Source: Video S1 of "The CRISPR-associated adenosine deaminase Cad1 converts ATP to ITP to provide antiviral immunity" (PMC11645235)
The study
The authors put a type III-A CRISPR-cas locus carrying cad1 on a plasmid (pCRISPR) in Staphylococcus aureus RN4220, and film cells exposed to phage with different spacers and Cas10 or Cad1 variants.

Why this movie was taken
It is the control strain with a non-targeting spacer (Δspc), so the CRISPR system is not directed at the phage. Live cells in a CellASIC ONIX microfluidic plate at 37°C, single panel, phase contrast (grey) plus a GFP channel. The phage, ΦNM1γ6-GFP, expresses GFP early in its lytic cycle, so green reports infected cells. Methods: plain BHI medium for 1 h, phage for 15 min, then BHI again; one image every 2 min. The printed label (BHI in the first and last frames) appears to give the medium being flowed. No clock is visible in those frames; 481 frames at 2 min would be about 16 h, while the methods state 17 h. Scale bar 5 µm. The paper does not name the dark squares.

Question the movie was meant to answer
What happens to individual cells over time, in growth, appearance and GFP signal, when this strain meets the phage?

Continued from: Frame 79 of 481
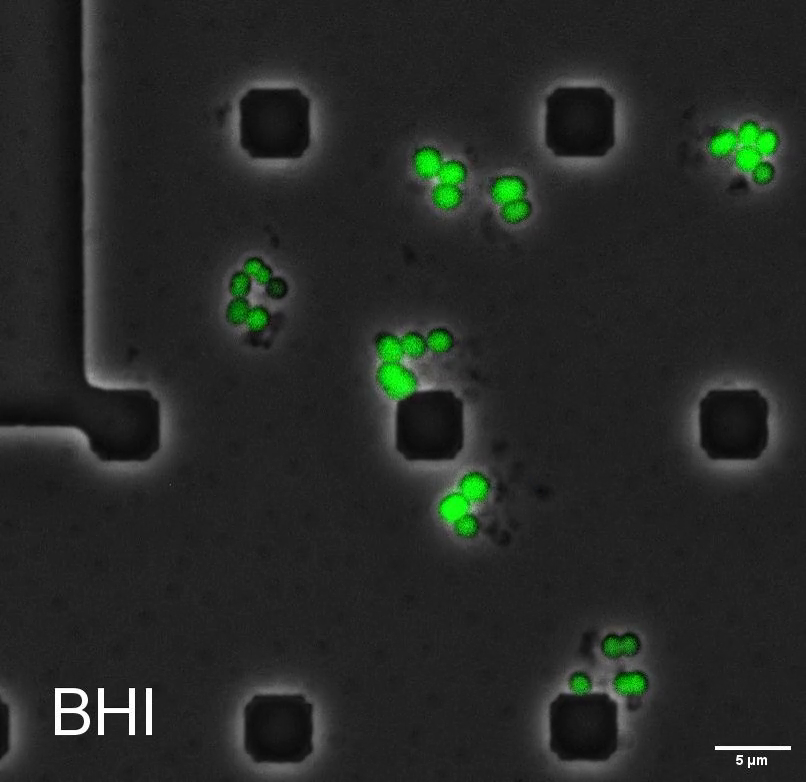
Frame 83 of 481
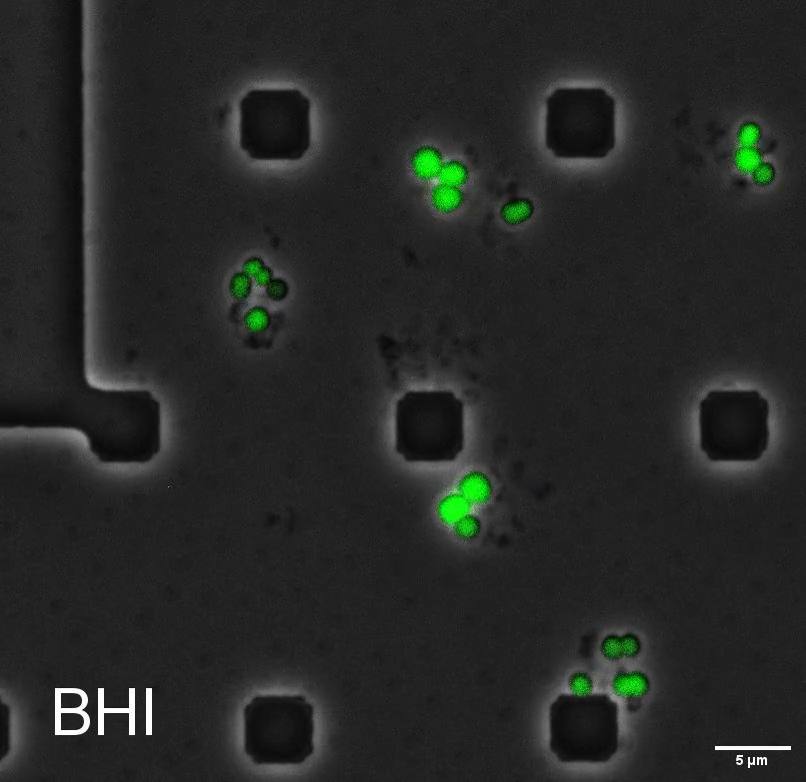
The lysis wave eliminates its first whole group. All remaining cells against the central support empty between 96 and 104 minutes after phage delivery began. A cell in the middle of the row goes first, then its outer neighbour, then both lobes of the large bright body within one 2-minute step, and finally the last cell. That last cell touched the first to burst yet outlived it by about 6 minutes, so contact with released endolysin is not immediately lethal. Slower wall damage from outside remains possible, as does each cell's own holin timing.

The far group loses two cells, at the start and end of this interval, and the zigzag group loses the brighter half of a pair. The wall-side group also resumes lysis: one dim cell brightens, then empties in the next step. Its weak infection was therefore still productive enough to reach lysis, just late. The lowest group and the one below the central support lose none. This group's complete loss is what failed protection would look like.

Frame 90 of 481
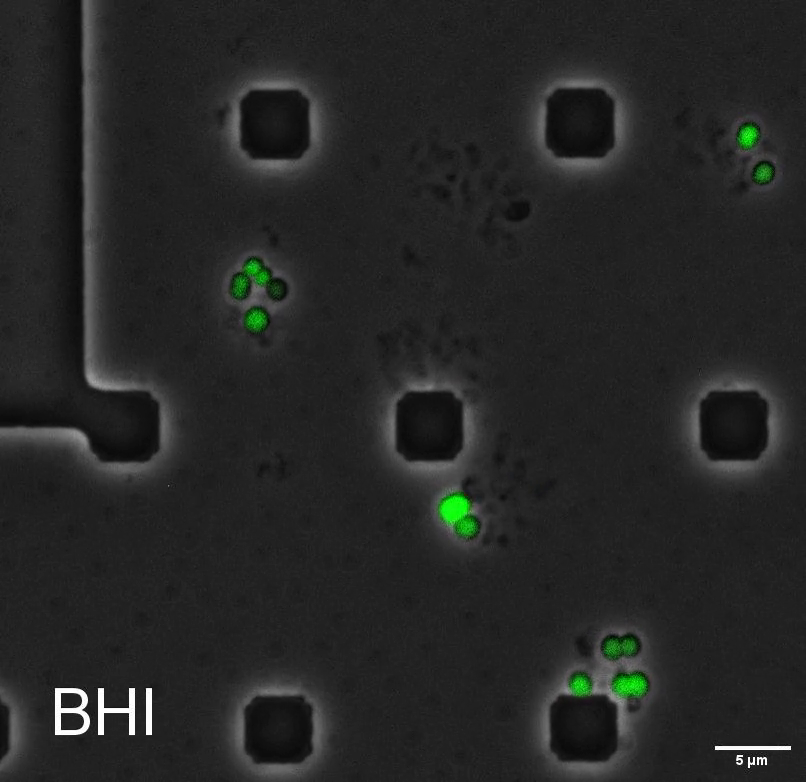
Lysis removes a second whole group: every GFP-filled zigzag cell is now gone. Its three large, bright cells, which had enlarged for most of the preceding hour, are lost together within 4 minutes, 108 to 112 minutes after phage delivery began, and one of them brightens just beforehand, probably as its envelope starts to fail. A dark, GFP-free body left among them breaks down to faint ghosts 2 minutes later. This again fits loss of the soluble contents first and collapse of the weakened wall afterwards.

The dimmer doublet nearby outlives that trio, then both its halves lose GFP within one 2-minute step, leaving a dark remnant. Its halves may be one compartment or sisters with matched holin timing. The far group loses its middle cell, and one bright cell below the central support bursts while its touching neighbour holds.

The wall-side and lowest groups lose none, but they are not in one state. In the lowest group the brighter doublet and the cell on the support are still gaining GFP and enlarging, so their infections remain active. The dimmer doublet beside them is already fading slightly, which suggests that its synthesis has largely stopped. None separates into daughters, so these look like slow or stalled infections rather than recovery.

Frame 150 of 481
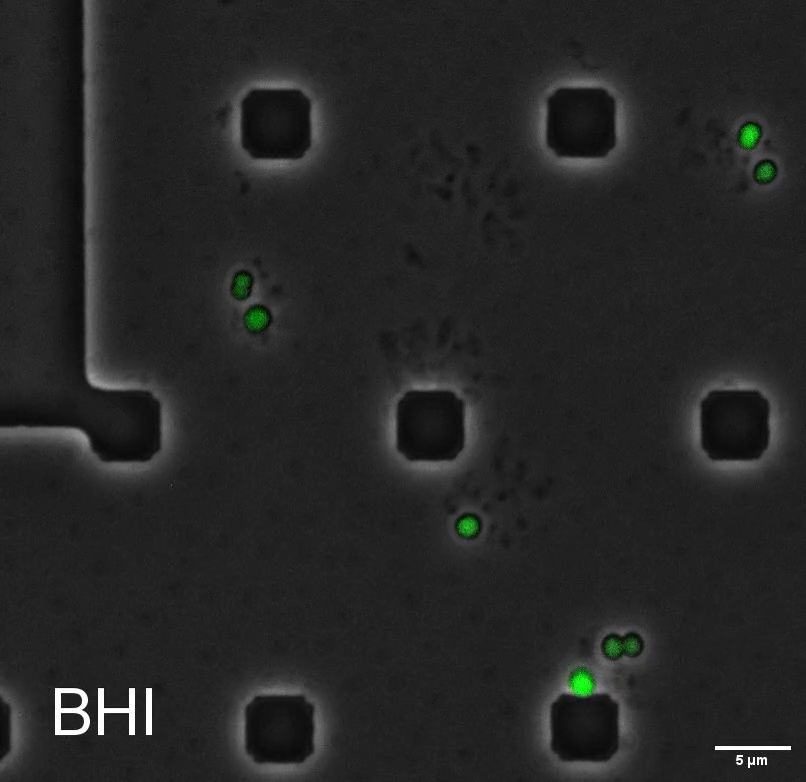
Lysis slows to a trickle, and the remaining infected cells separate into two kinds. By about 128 minutes after phage delivery began, the brightest cell below the central support and, one after the other, both halves of the small wall-side pair have burst. The dim wall-side cell holds until about 190 minutes, loses its GFP by 194 while staying round and dark, then shrinks to a ghost over the next 10 minutes or so.

In the lowest group, the cell on the support and the neighbouring bright doublet gain GFP and enlarge for about another hour, then level off, although the display is near its ceiling there. They were still expressing phage genes and adding volume. The doublet then loses GFP in both halves in one step, 230 to 232 minutes after delivery began, leaving a dark body that is shredded 2 minutes later: a slow infection that still ended in abrupt lysis.

The dim doublet beside them instead fades slowly, as do the remaining wall-side cells, without dividing. GFP synthesis there has probably nearly stopped, leaving bleaching or turnover to win. Nine cell bodies stay phase-dark, sealed and arrested. ΦNM1γ6 is a virulent mutant of ΦNM1 [PMC5754349], so stable lysogeny is unlikely; stalled infection is my guess.

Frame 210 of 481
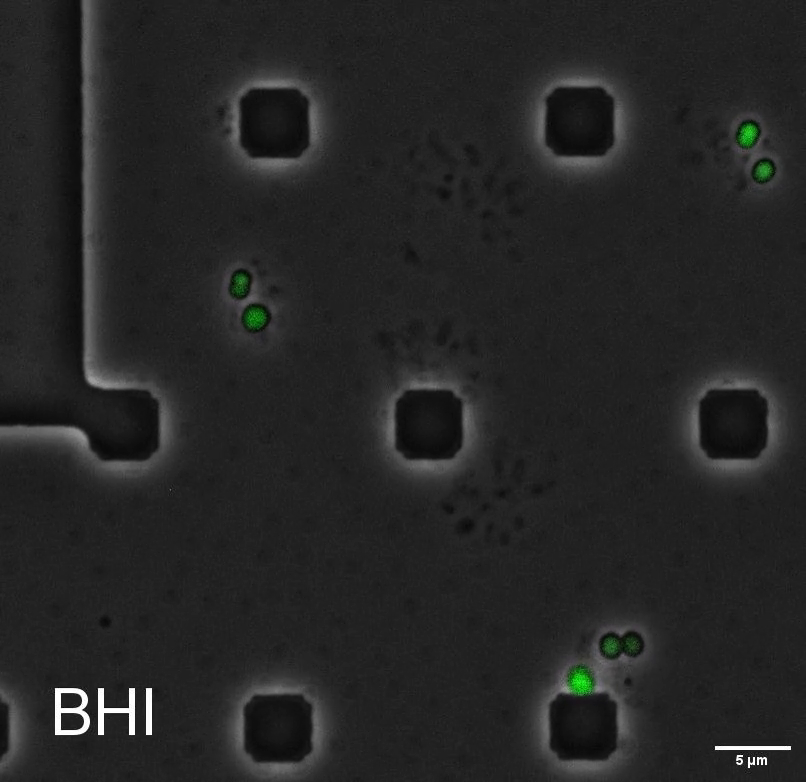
Lysis has nearly stopped: only one infected cell bursts in these 100 minutes. It is the last cell below the central support, which keeps its GFP until 244 minutes after phage delivery began, is a round, GFP-free body at 246, and shrinks to a remnant over about 8 minutes. This group is the third to be lost entirely. The cell had outlasted its siblings by nearly two hours, so at least one of the bodies I suspected of stalling was still able to lyse.

The survivors in the far, wall-side and lowest groups stay phase-dark and hold GFP, so their envelopes are probably sealed. None divides, although healthy cells in BHI would normally double several times in this period. No survivor clearly gains GFP now: the lower far cell holds level, the upper one and the wall-side doublet lose some, and the lowest group's dim doublet falls by roughly 40 percent, most clearly in one half. That pattern fits little or no new expression, with bleaching or turnover setting the decline and residual synthesis perhaps balancing it in the lower far cell. Persistence here therefore looks like arrest without recovery, perhaps through exhausted metabolism or holin failing to trigger; neither is visible.

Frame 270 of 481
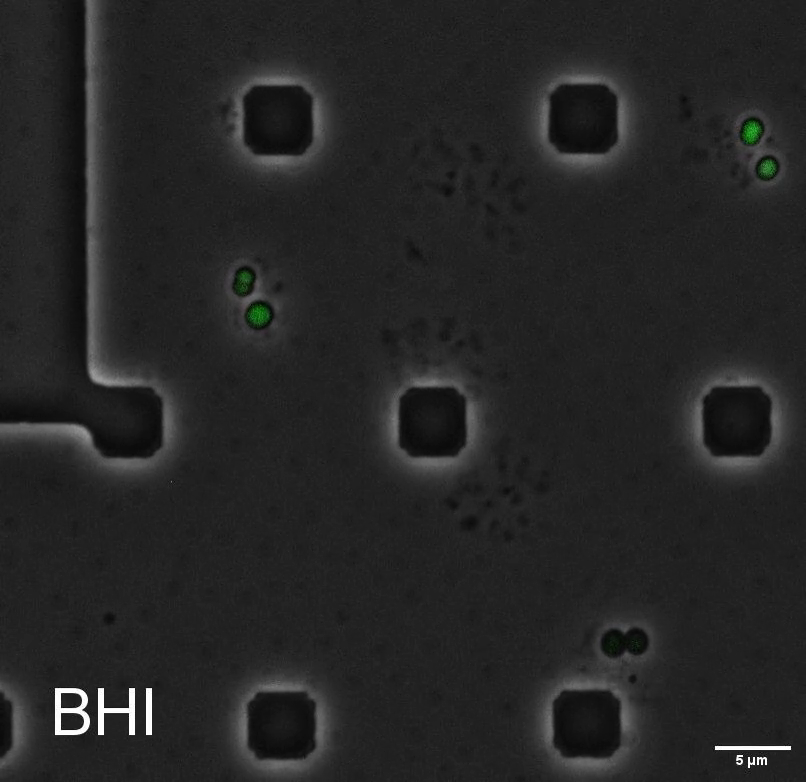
The remaining cells are still arrested, and the infected cell on the lowest support finally lyses. It shifts slightly off the support at about 374 minutes after phage delivery began and still holds clear GFP at 382. Within the next 2-minute step it becomes a round, GFP-free body, and 2 minutes later that body has collapsed. Losing its contents before its outline shows a burst rather than a cell carried off whole by flow, although flow may then have removed the debris, since little ghost remains. This infection took more than six hours to reach lysis.

The doublet beside it fades gradually in both halves until GFP is barely detectable, a loss of about three quarters, yet stays phase-dark. Such slow loss without collapse argues against bursting and fits bleaching or turnover no longer matched by synthesis, or slow leakage. The far pair and the wall-side cells lose only about a fifth to a third of their GFP under the same imaging, so bleaching alone does not set the rate; residual expression, protein turnover or leakage probably differs between cells.

None of the survivors divides in about two hours of BHI. Losing GFP in the doublet therefore does not indicate recovery, and no resistant cell has begun repopulating this field.

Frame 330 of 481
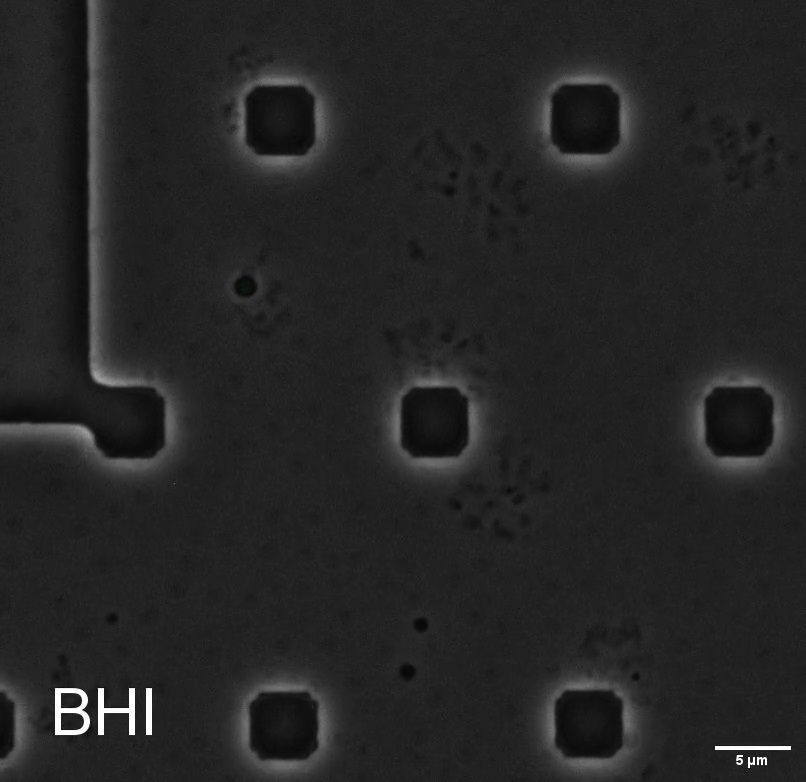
The long arrest ends in a late wave of cell breakdown: six of the seven remaining cell bodies are lost in two hours, with no division first. The lowest doublet, already almost without GFP, fails one half at a time: one half shrinks and collapses at 486 to 488 minutes after phage delivery began, its partner about 10 minutes later. The upper far cell loses its GFP between 518 and 520 and the lower one between 542 and 544. Each leaves a dark, GFP-free body that shrinks to a ghost, again losing contents before the wall remnant collapses.

The large wall-side cell fails differently. From about 510 minutes it swells by roughly a third in outline while its GFP falls by half, then empties between 554 and 556. Swelling would dilute GFP, but the total also drops, so I think its envelope was becoming leaky and its wall was yielding to turgor. One half of the doublet beside it, also slightly swollen, goes between 574 and 576; the other stays round and dark with barely detectable GFP, so it may be intact but leaking or fading.

Fading GFP therefore did not mean escape from lysis. Very late holin triggering could explain this, perhaps as membrane energy failed; the cells' own autolysins are an alternative. No cell has recovered.

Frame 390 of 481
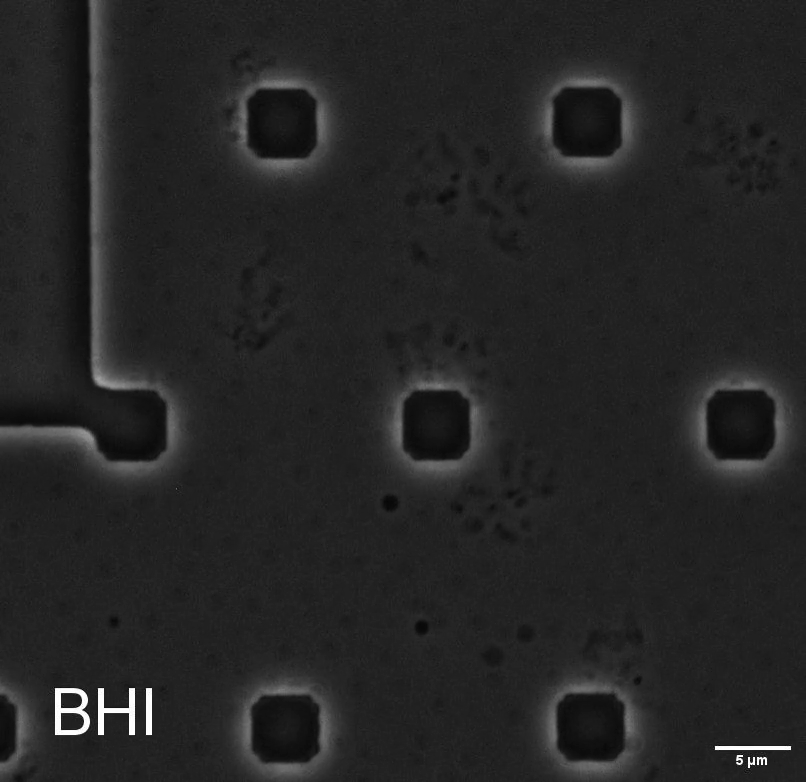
The last founder-derived cell breaks down, so this infection has now destroyed all six groups. The remaining half of the wall-side doublet still had a trace of GFP at 598 minutes after phage delivery began. It has none discernible by 618, stays round and dark at 638, and is reduced to a faint ghost by 658. That repeats the sequence in which contents are lost before the wall remnant collapses, although its GFP was so weak that simple fading could also explain its disappearance. The residue left in place argues against the cell being washed away. Very late holin triggering or its own autolysins remain possible causes.

Afterwards only ghosts remain in the groups. A few round, GFP-free bodies lie outside them, some newly arrived, probably carried in by flow. The one below the central support neither grows nor divides over about 100 minutes, so nothing here is repopulating the field. In this field, no founder lineage survived the infection.

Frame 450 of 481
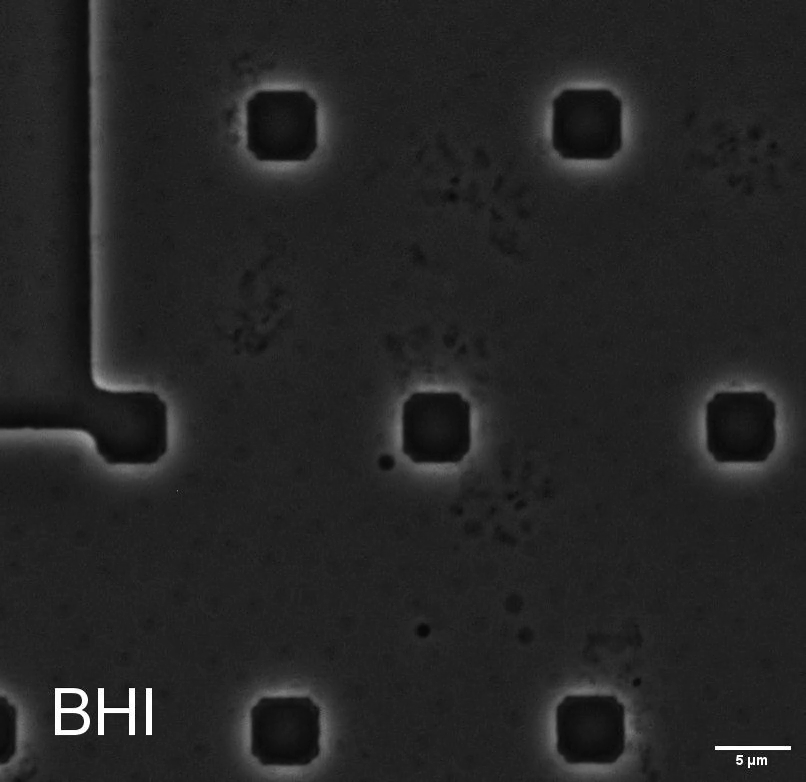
The infected population stays extinct: from 718 to 838 minutes after phage delivery began, no cell grows, divides or shows GFP. The ghosts of the six groups keep nearly the same arrangement, so the remnants probably still adhere to the chamber surfaces and are degraded slowly, if at all. They are likely partly digested, insoluble peptidoglycan with trapped debris, since the soluble cytoplasm was lost at lysis.

The round, GFP-free body below the central support creeps toward it, then settles alongside by about 798 minutes. Because the ghosts do not move with it, it is probably a loosely held body pushed by flow. It stays single without enlarging through two more hours of BHI, so it behaves like a dead or dormant cell, or not a cell at all. The absence of GFP cannot decide between these.

The field thus contains no visible host left to support another phage cycle, and no sign of resistant regrowth.

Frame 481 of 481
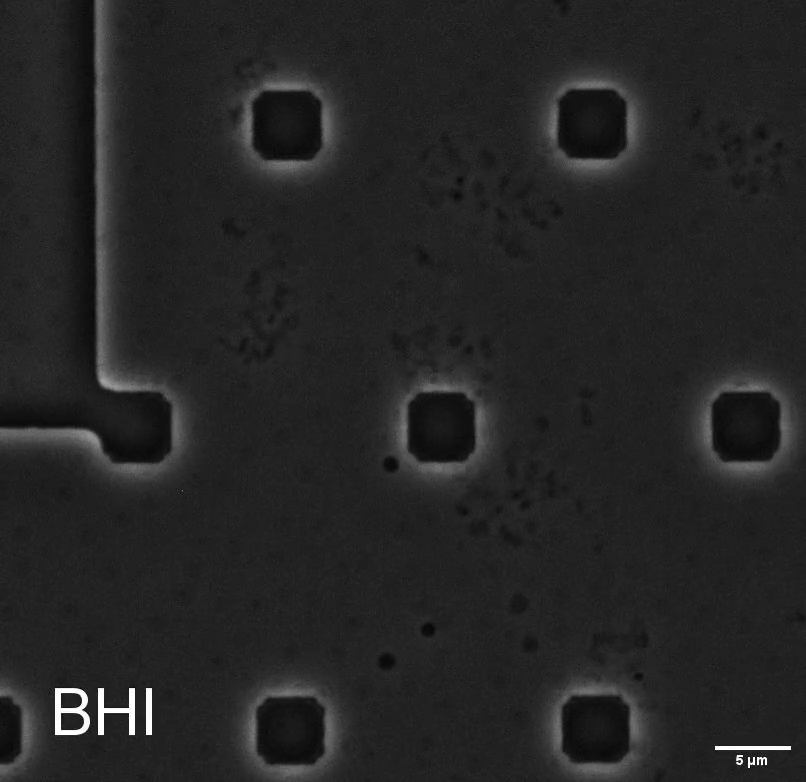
The infected population remains extinct to the end: from 838 to 900 minutes after phage delivery began, no body grows, divides or shows GFP. The older ghosts barely change, consistent with adherent wall remnants that degrade very slowly once the cell's contents are gone.

A round, GFP-free body appears beside the isolated one near the lower supports within a single step at about 880 minutes. Its neighbour is unchanged, so it was probably carried in by flow rather than produced by division. In the very last 2-minute step, small irregular pieces also appear near several ghost groups and beyond them. Their simultaneous, scattered arrival fits drifting wall debris, not regrowth.

Overall, most founder descendants lysed during the first two hours of infection, while a few arrested and broke down as late as about 11 hours. That fits a strain lacking phage-directed CRISPR immunity, although this field cannot show how many virions were released or directly establish that Cad1 stayed off.

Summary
*Staphylococcus aureus* carrying type III-A CRISPR with a non-targeting spacer should not recognise this phage, so Cad1 should stay off and infection should run to lysis. In plain BHI (0–60 min), founders resumed growth and roughly doubled. Phage was then delivered for about 16 min, and division continued through it. GFP, reporting early phage expression, appeared 18 min after delivery began and reached some cells of all six groups within another 4 min; late cells were still catching up at 44 min. A few daughters still separated as GFP rose, the last clear case at 40–42 min. After that, infected cells could become two-lobed and kept enlarging, but none clearly proliferated.

Lysis started at about 46 min. Cells burst singly or in small clusters, usually losing GFP within one 2-minute step and leaving ghosts, presumably through holin and endolysin. Most were gone by about two hours. Nine bodies remained phase-dark at 238 min. One lysed at 244–246 min and another at 382–384 min; the others broke down between about 486 and 650 min, one after clear swelling. No regrowth followed through 900 min.

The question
The movie answers this clearly for cell fate and only partly for mechanism. Cells grow and divide before phage (frames 1–31) and briefly afterwards (39–53). They then switch on GFP almost everywhere (44–49), enlarge without multiplying, and mostly burst into ghosts (53–90). A minority persist for hours, with GFP rising, holding or fading (150–270), before breaking down (330–390). No founder lineage recovers (450–481).

This is what unprotected cells should do; in closely related work, infected GFP-positive staphylococci lysed when the CRISPR effector was absent [PMC12715507]. A companion movie of this study (file MMC4, strain not stated in the file), with the same printed phage pulse, shows few GFP-positive cells and growth to a full field, so the chamber and imaging do not by themselves cause the loss. One field still cannot show that Cad1 was off, that virions were released, or that late deaths were phage-driven.

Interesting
1. Lysis timing varies widely and does not follow GFP level: dim cells sometimes burst before bright siblings, and some cells held for 8–11 h (frames 57, 210, 330). Cells that delay lysis in the first hours keep enlarging and gaining GFP (frames 79, 90, 150), so growth outlasts proliferation. The spread is clear; its cause is not. Phage dose, infection timing or host energy could set holin triggering. Labelled phage genomes, a membrane-potential dye and holin mutants would test this.

2. Adjacent cells sometimes burst together, including three within 2 minutes (frame 74). Shared infection history or endolysin from neighbours could explain it, but touching survivors and coincident distant bursts weaken lysin spread. I am unsure. Compare clustering with randomised burst times, image faster, and add purified endolysin.

3. Some cells lose GFP yet stay dark and round before collapsing to ghosts (frames 70, 90, 330), and one late survivor swelled by about a third while losing GFP before it emptied (330). Soluble contents may escape before the wall fails. I am moderately confident of the sequence. Membrane-impermeant DNA dye plus fluorescent wall labelling would test it, and autolysin mutants would show whether host enzymes drive the late collapses.

